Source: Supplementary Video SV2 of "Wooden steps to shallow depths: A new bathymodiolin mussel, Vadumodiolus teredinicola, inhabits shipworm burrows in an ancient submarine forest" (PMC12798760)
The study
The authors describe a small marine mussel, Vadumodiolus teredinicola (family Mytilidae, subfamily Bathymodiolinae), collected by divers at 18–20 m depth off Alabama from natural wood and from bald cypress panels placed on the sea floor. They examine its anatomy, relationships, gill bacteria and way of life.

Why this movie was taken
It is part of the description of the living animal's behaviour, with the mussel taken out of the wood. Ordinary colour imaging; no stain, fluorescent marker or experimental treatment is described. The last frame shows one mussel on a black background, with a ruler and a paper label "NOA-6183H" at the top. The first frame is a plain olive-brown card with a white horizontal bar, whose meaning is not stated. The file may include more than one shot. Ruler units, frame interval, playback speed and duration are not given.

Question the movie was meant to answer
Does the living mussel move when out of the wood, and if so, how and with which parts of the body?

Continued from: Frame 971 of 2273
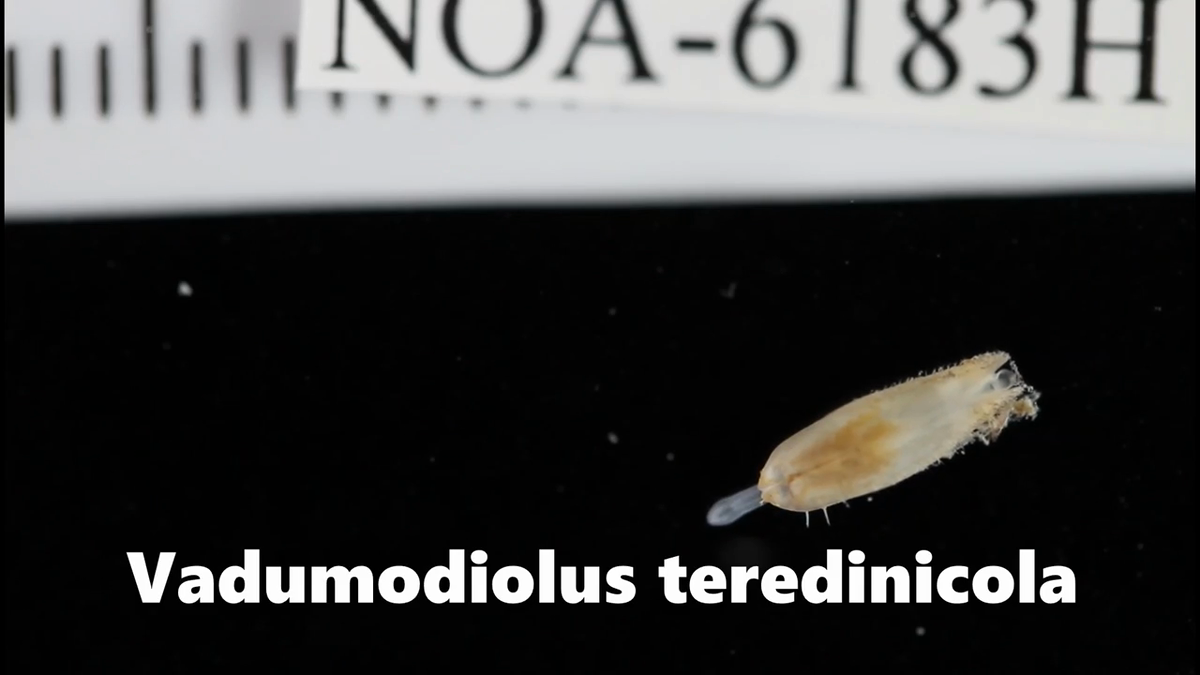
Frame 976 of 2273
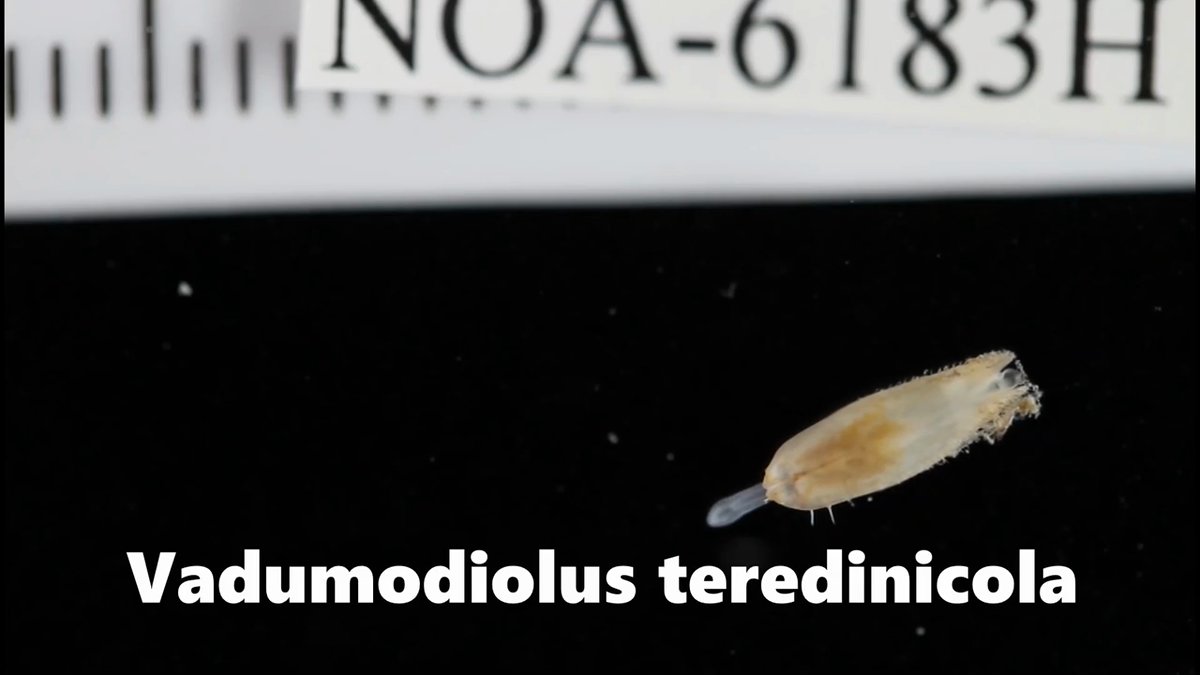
The mussel is slipping backward as its foot lengthens: the shell slides a short way posteriorly along its long axis, while the foot tip keeps its place and the exposed foot grows longer by several per cent. A held tip with a retreating shell is the reverse of the power stroke. The elongating foot may be pushing against its contact point and moving the poorly braced shell instead of advancing the tip. Equally, the pedal retractors may be relaxing and letting a stretched attachment at the posterior end draw the shell back, pulling the foot out with it; the posterior clump does shift closer to the shell as the retreat goes on.

The fine projections shift back with the shell while a speck beside it stays put, so a general water current does not explain the movement and the projections are not acting as a tether. The slip is the second bout of this retreat: the shell had come to rest after the first and has just begun to slide again, faster than before.

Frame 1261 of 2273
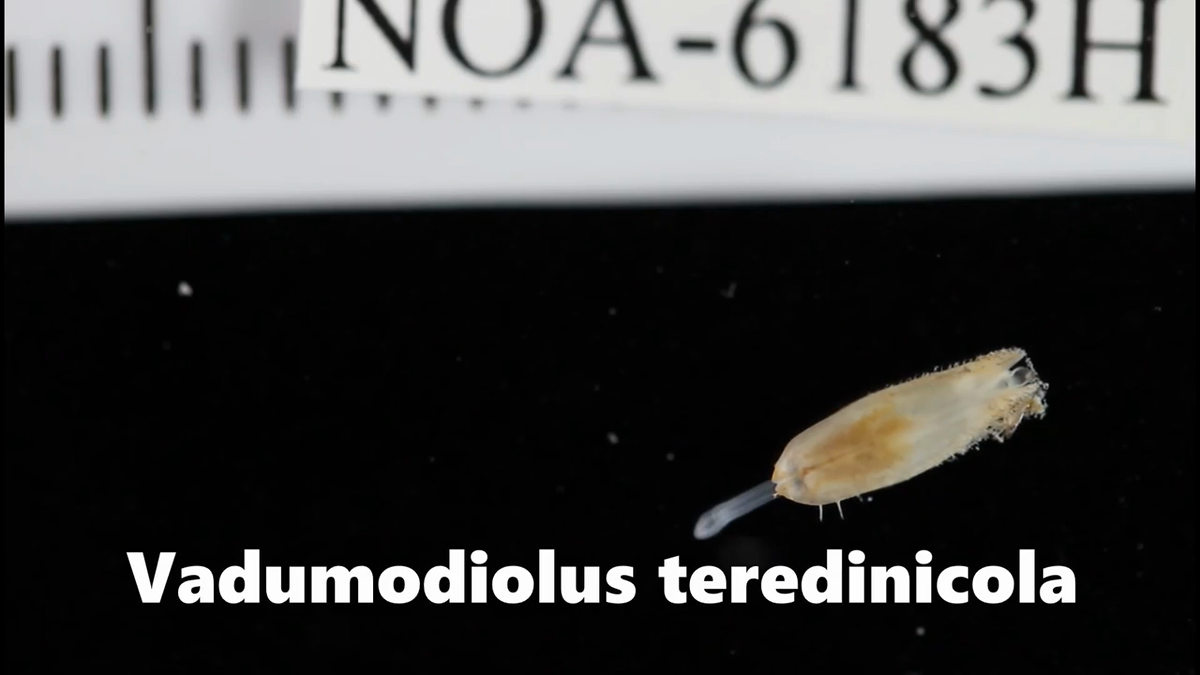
The mussel is in a long reaching phase: its foot lengthens by roughly 40% and becomes slimmer, with no new pull of the shell. The first part of the extension still goes mostly into backward slip. After that the shell only creeps back, while the foot tip advances, a little faster toward the end. Overall, somewhat more of the added length moves the tip forward than pushes the shell back. Even so, the shell is now almost back where it stood before the last pull, so that pull has gained the body nearly nothing; what remains is a foot planted farther ahead.

The shaft narrows by a little over a tenth, the clearest thinning so far, which fits transverse and circular muscles squeezing it while the pedal retractors stay relaxed. The thinning is slightly less than a constant volume would require, so some extra foot or blood probably enters the exposed part. The posterior clump has settled back against the shell, so any elastic tug from behind has probably eased, which may be why the slip fades. The reach is much slower than the earlier pulls, perhaps because the tip is testing for a hold.

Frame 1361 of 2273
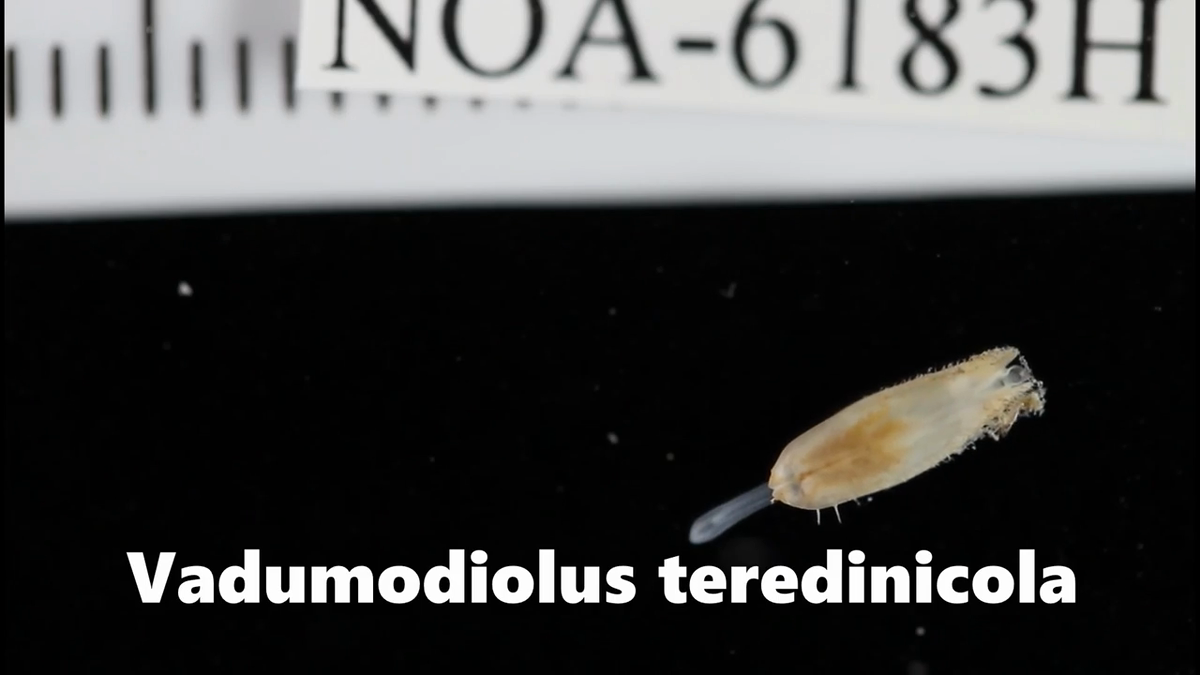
The mussel finishes its reach and starts a new power stroke. The foot tip first creeps forward a little more while the shell holds still, then stops advancing and stays in place for a short pause. Only at the end of the interval does the whole shell, with its fine projections, shift toward the tip, by about 3% of its length, and the exposed foot shortens a little.

That order fits the tip gaining a hold before the pedal retractors begin to shorten. The pause may be the time needed to press the tip down, perhaps with mucus, though the adhesion itself cannot be seen. The backward slip is almost absent during this last part of the reach, so friction under the shell was enough once extension became slow.

The posterior opening keeps its width as the pull begins. In burrowing bivalves the valves close as the foot is retracted (PMC6361212), but this crawling mussel shows no such closure here. The stroke is only beginning, so its net gain is not yet known.

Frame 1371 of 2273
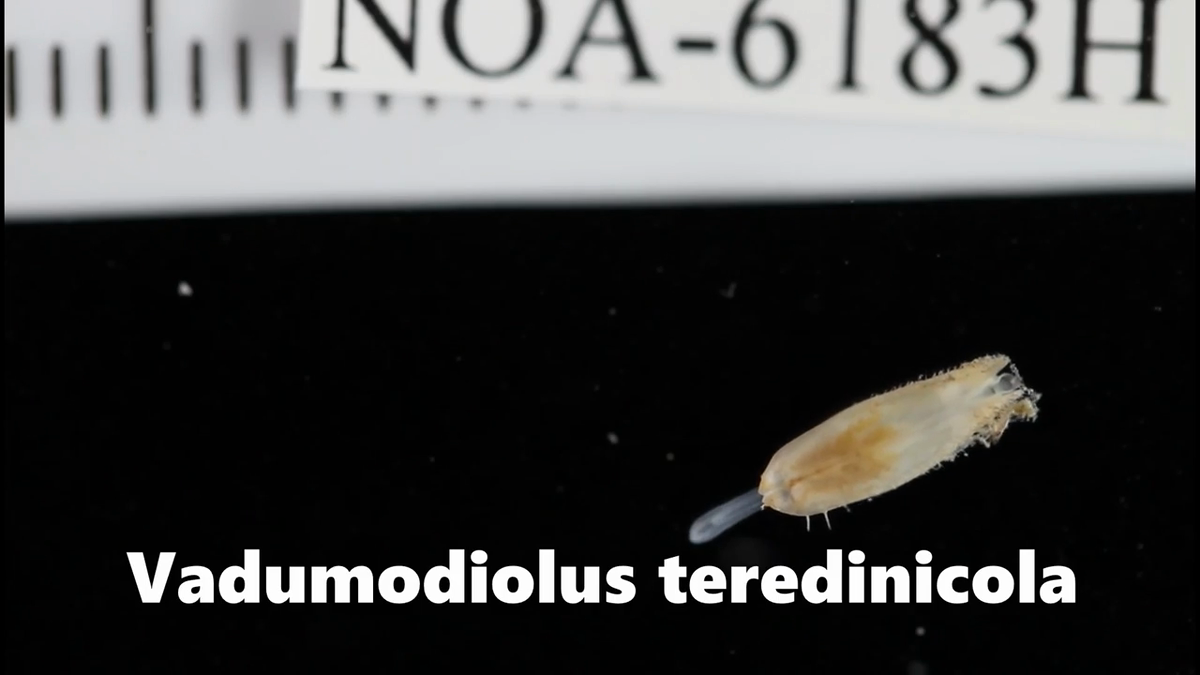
The mussel is now in the main part of its power stroke: the pedal retractors are probably shortening steadily and hauling the shell toward the anchored foot tip. The tip keeps its place while the whole shell glides forward along its long axis by about 4% of its length, and the exposed foot shortens by a little over a tenth. The shell's advance roughly matches the length lost from the foot, so the pull goes into moving the body with no visible slip at the tip. Frame for frame, the foot shortens more than ten times faster than it lengthened during the long reach, which fits direct muscle shortening against a hold already made.

The posterior gape stays open, with a rounded translucent structure inside it, probably mantle or siphonal tissue, so this stroke gives no support for valve adduction helping the pull. Behind it, the posterior clump begins to be drawn out again as the shell moves away. A long stretch of foot remains exposed.

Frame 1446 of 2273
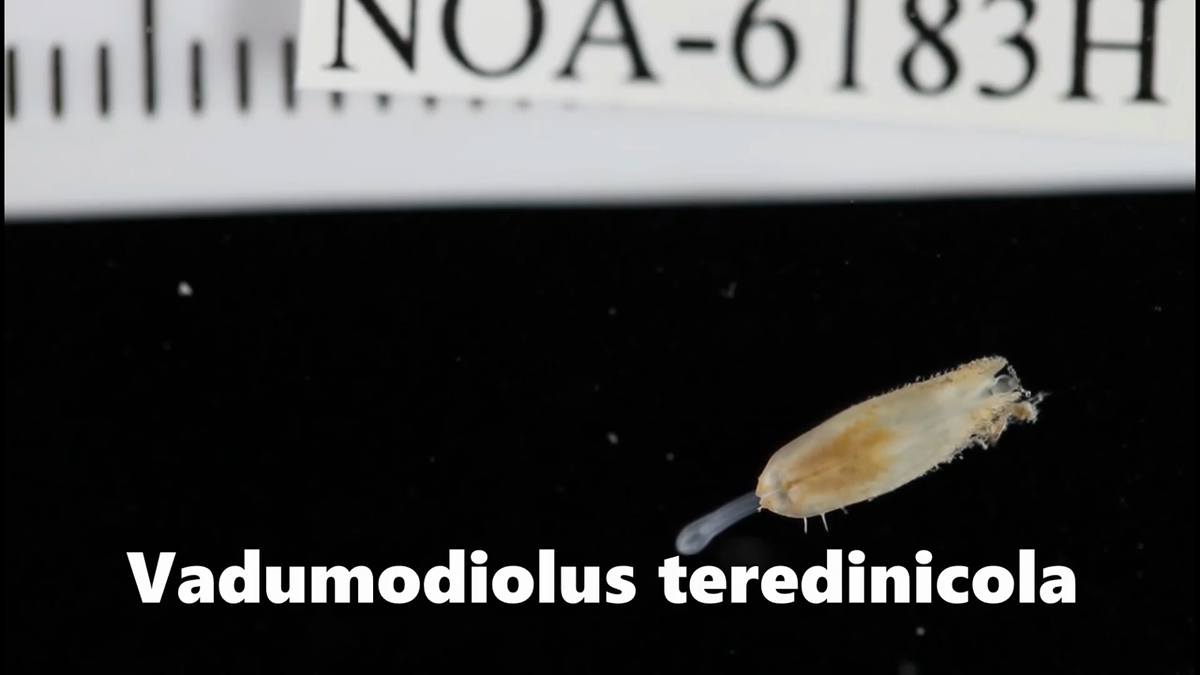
The mussel ends its pull and begins reaching again. The shell glides a final tiny distance forward and then holds, while the foot tip creeps ahead along nearly the same line, with a somewhat faster advance at the end. The exposed foot gains roughly 15% in length. The pull was a short one, worth only about 7–8% of the shell length in all.

This time the shell does not slide back as the foot lengthens: the fine projections stay level with a nearby speck. Almost all the new length goes into moving the tip, so the small gain is kept. The posterior clump stays drawn out and a wispy strand begins to show behind it, so a stretched attachment alone does not force the shell back. Probably the tip released its hold early, or the extension was gentle enough for friction under the shell to resist it. Backward slip is thus not a fixed part of each cycle.

The shaft becomes slimmer behind a slightly bulbous, faintly bent tip, consistent with transverse and circular muscles squeezing the shaft while the tip probes for its next hold.

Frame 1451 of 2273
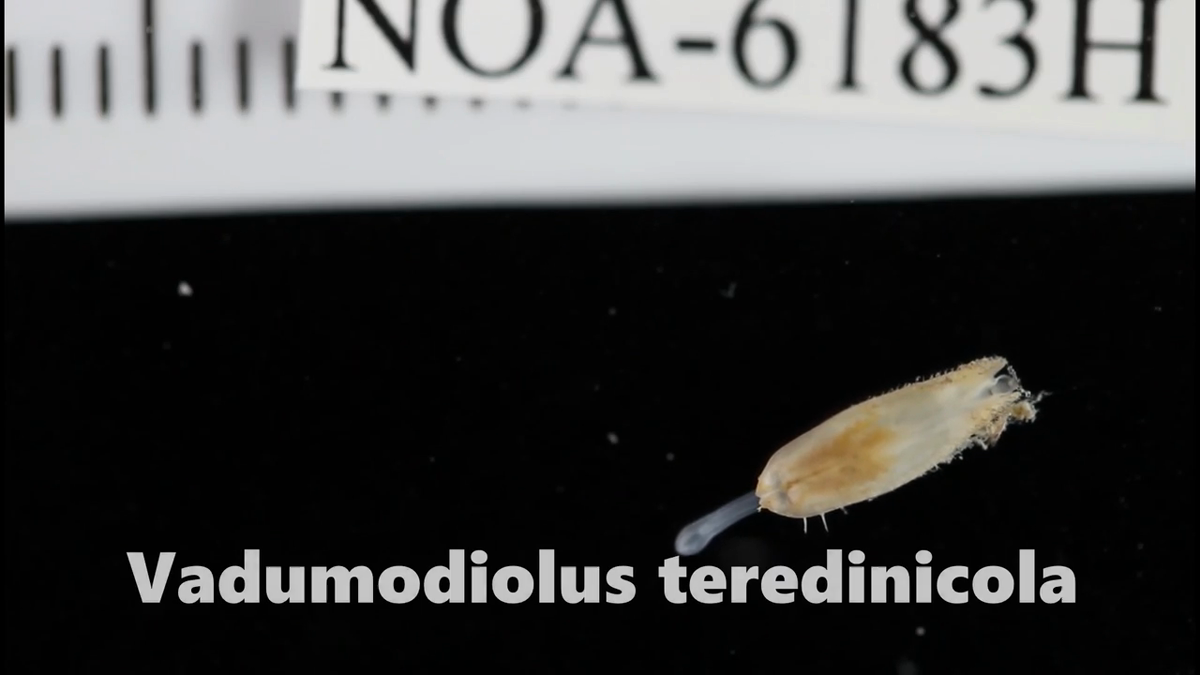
The mussel stays in its reaching phase without a new step. Over these few frames the foot remains extended and slender in the same direction, and the shell and its fine projections hold their place beside the nearby specks. Any advance of the foot tip is too slight to count as an event.

The still shell shows that the small gain from the last pull is being kept and that neither backward slip nor a new haul by the pedal retractors has begun. The foot's transverse and circular muscles are probably keeping it stiff while the tip continues its slow search or settles for a hold. So short an interval cannot separate a true pause from a slow creep.

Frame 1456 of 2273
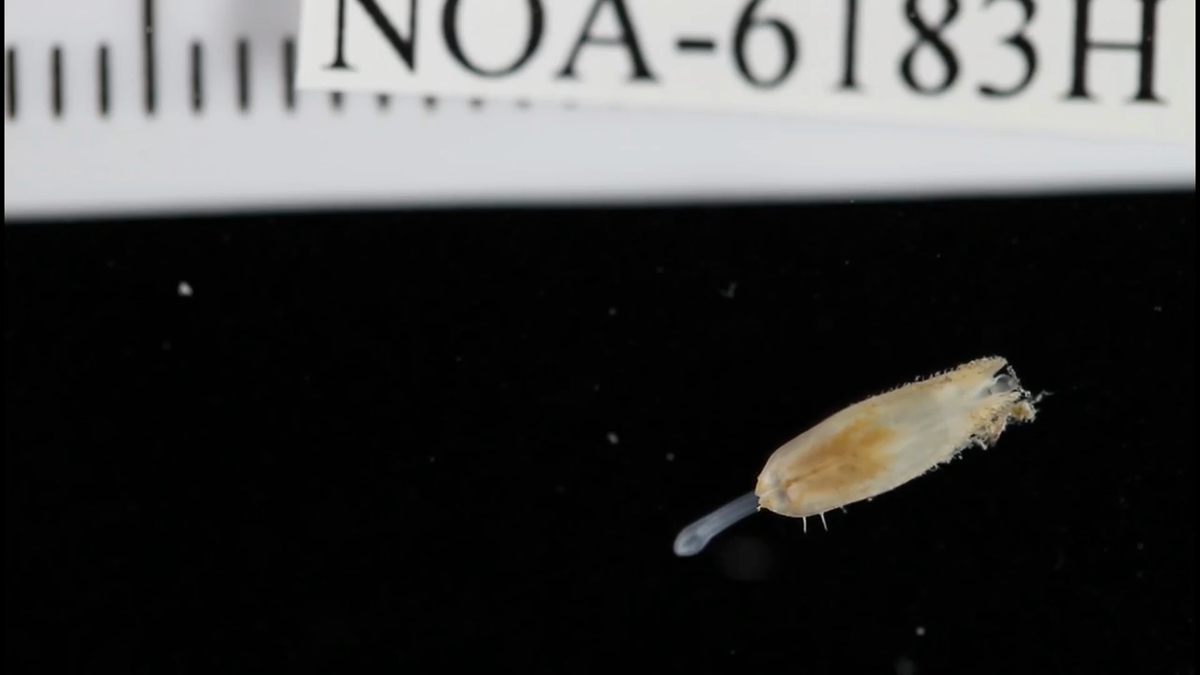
The mussel carries on reaching at the same slow pace, with no new step. Its foot stays long, slender and slightly bent behind the rounded tip. Any forward creep of the tip is barely measurable, though its direction agrees with the slow extension already under way. The shell and its fine projections keep their place beside the nearby specks, so the pedal retractors have not begun to haul, and the lengthening foot is not pushing the shell back.

The foot's transverse and circular muscles are probably still holding it stiff while the tip searches or settles. The only clear change, the loss of the species caption, is an edit and not a response of the animal. The last pull's small gain is intact, but whether the tip has taken a hold will show only when the shell next moves.

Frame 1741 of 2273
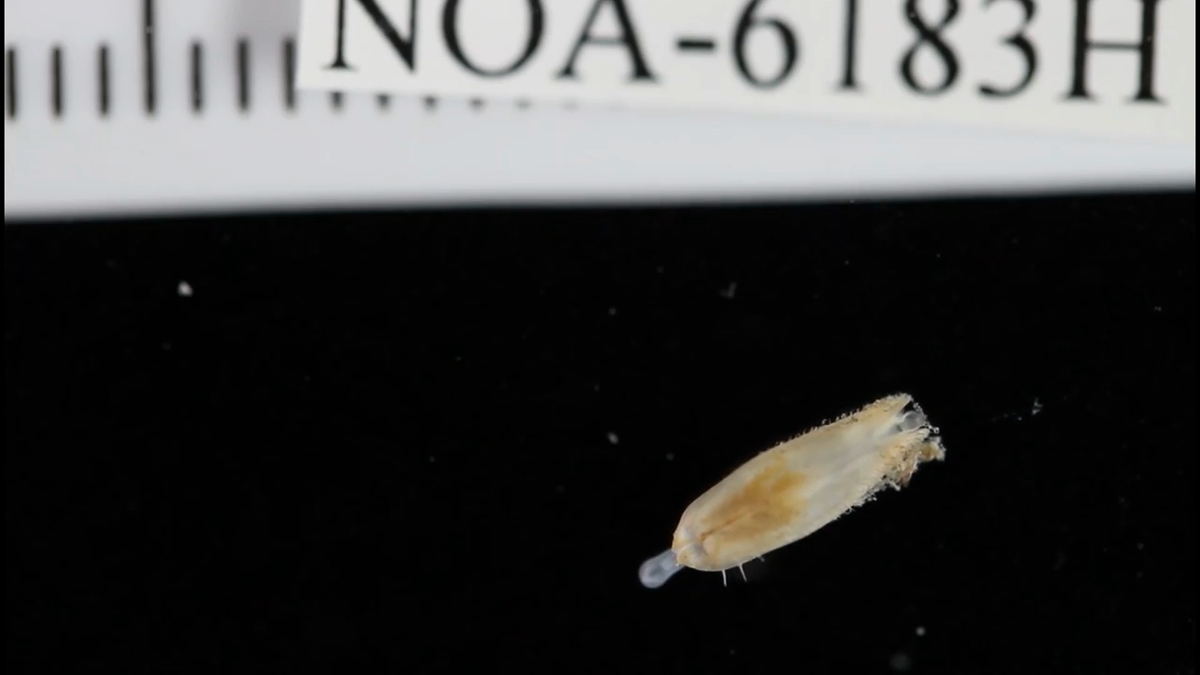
The mussel completes its largest clear stride so far and starts another reach. The foot first lengthens slowly to a maximum while the shell creeps slightly forward. It points 10–13 degrees off the shell's long axis, toward the flank with the fine projections. The tip then stays fixed as the shell is hauled about a third of its own length up to it, leaving only a stub of foot, probably by strong shortening of the pedal retractors against a firm hold. The shell's heading swings by about 4 degrees toward the side the foot reached, so the placing of the foot also steers. The gape remains open, so full valve closure is not involved.

Behind the shell, the pull stretches a fine strand from the posterior clump. The strand then lets go, leaving debris behind as the clump springs back. The shell does not speed up at that moment, so the drag was small compared with the pull. The strand may be mucus or a byssal thread.

The foot is now extending again, and the shell slips back by only a few per cent of its gain. Losing the trailing strand may have removed an elastic tug, though the previous reach also went without slip while the clump was stretched. The longer reach and small slip made this stride efficient.

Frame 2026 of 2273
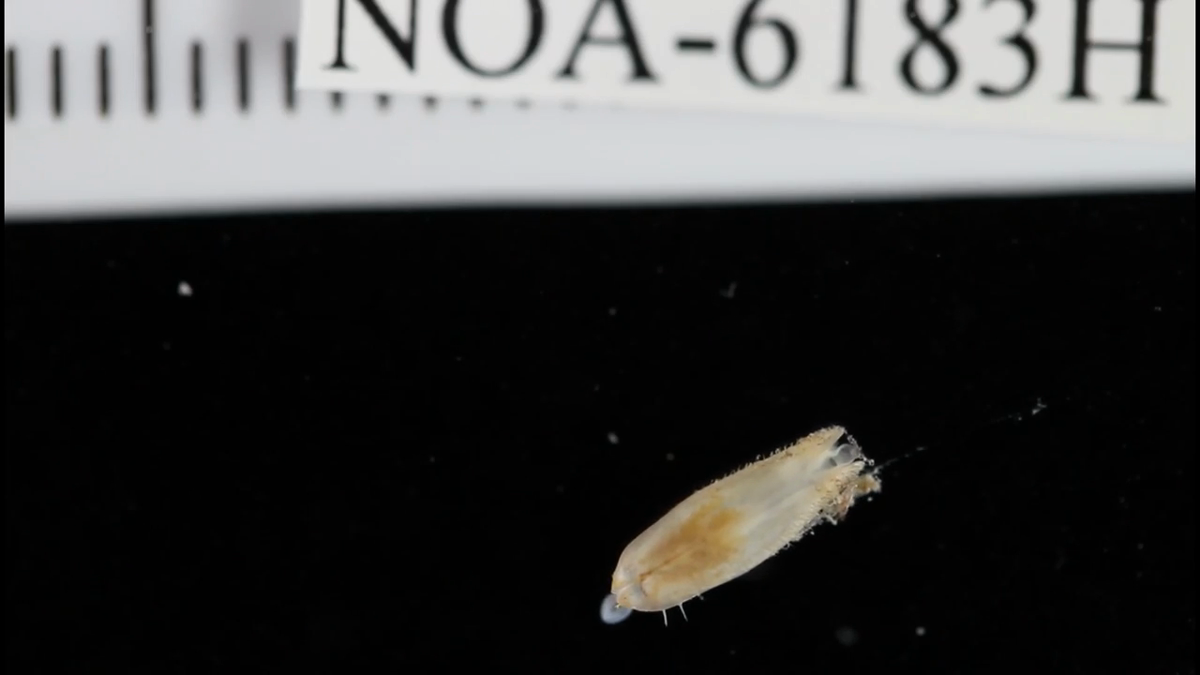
The mussel completes another full stride, gaining about a quarter of its shell length, and starts the next reach. The foot first lengthens while the shell stays put, so almost all the extension moves the tip. It does not thin measurably, so more foot is probably sliding out or filling with blood. The shell is then hauled forward quickly, with the tip essentially fixed while still visible, as expected if the pedal retractors shorten against a firm hold. The foot again points about 10 degrees to the flank with the projections, and the shell turns another 2 degrees that way. Late in the pull the shell moves slightly past that anchor point and hides the foot completely, so the foot has been overrun beneath the shell, withdrawn, or both.

The foot then re-emerges slowly as a rounded stub with almost no backward slip. The gape stays open throughout.

A fine strand again trails from the posterior clump, in line with the debris left earlier, and the clump is once more drawn out. Either the earlier strand never fully detached or a new one was drawn out; mucus or byssus could explain it, and it did not stop the stride. The shell keeps its gain despite this strand, so elastic recoil is not enough by itself to cause slip. Gentler extension or better bracing of the shell may also matter.

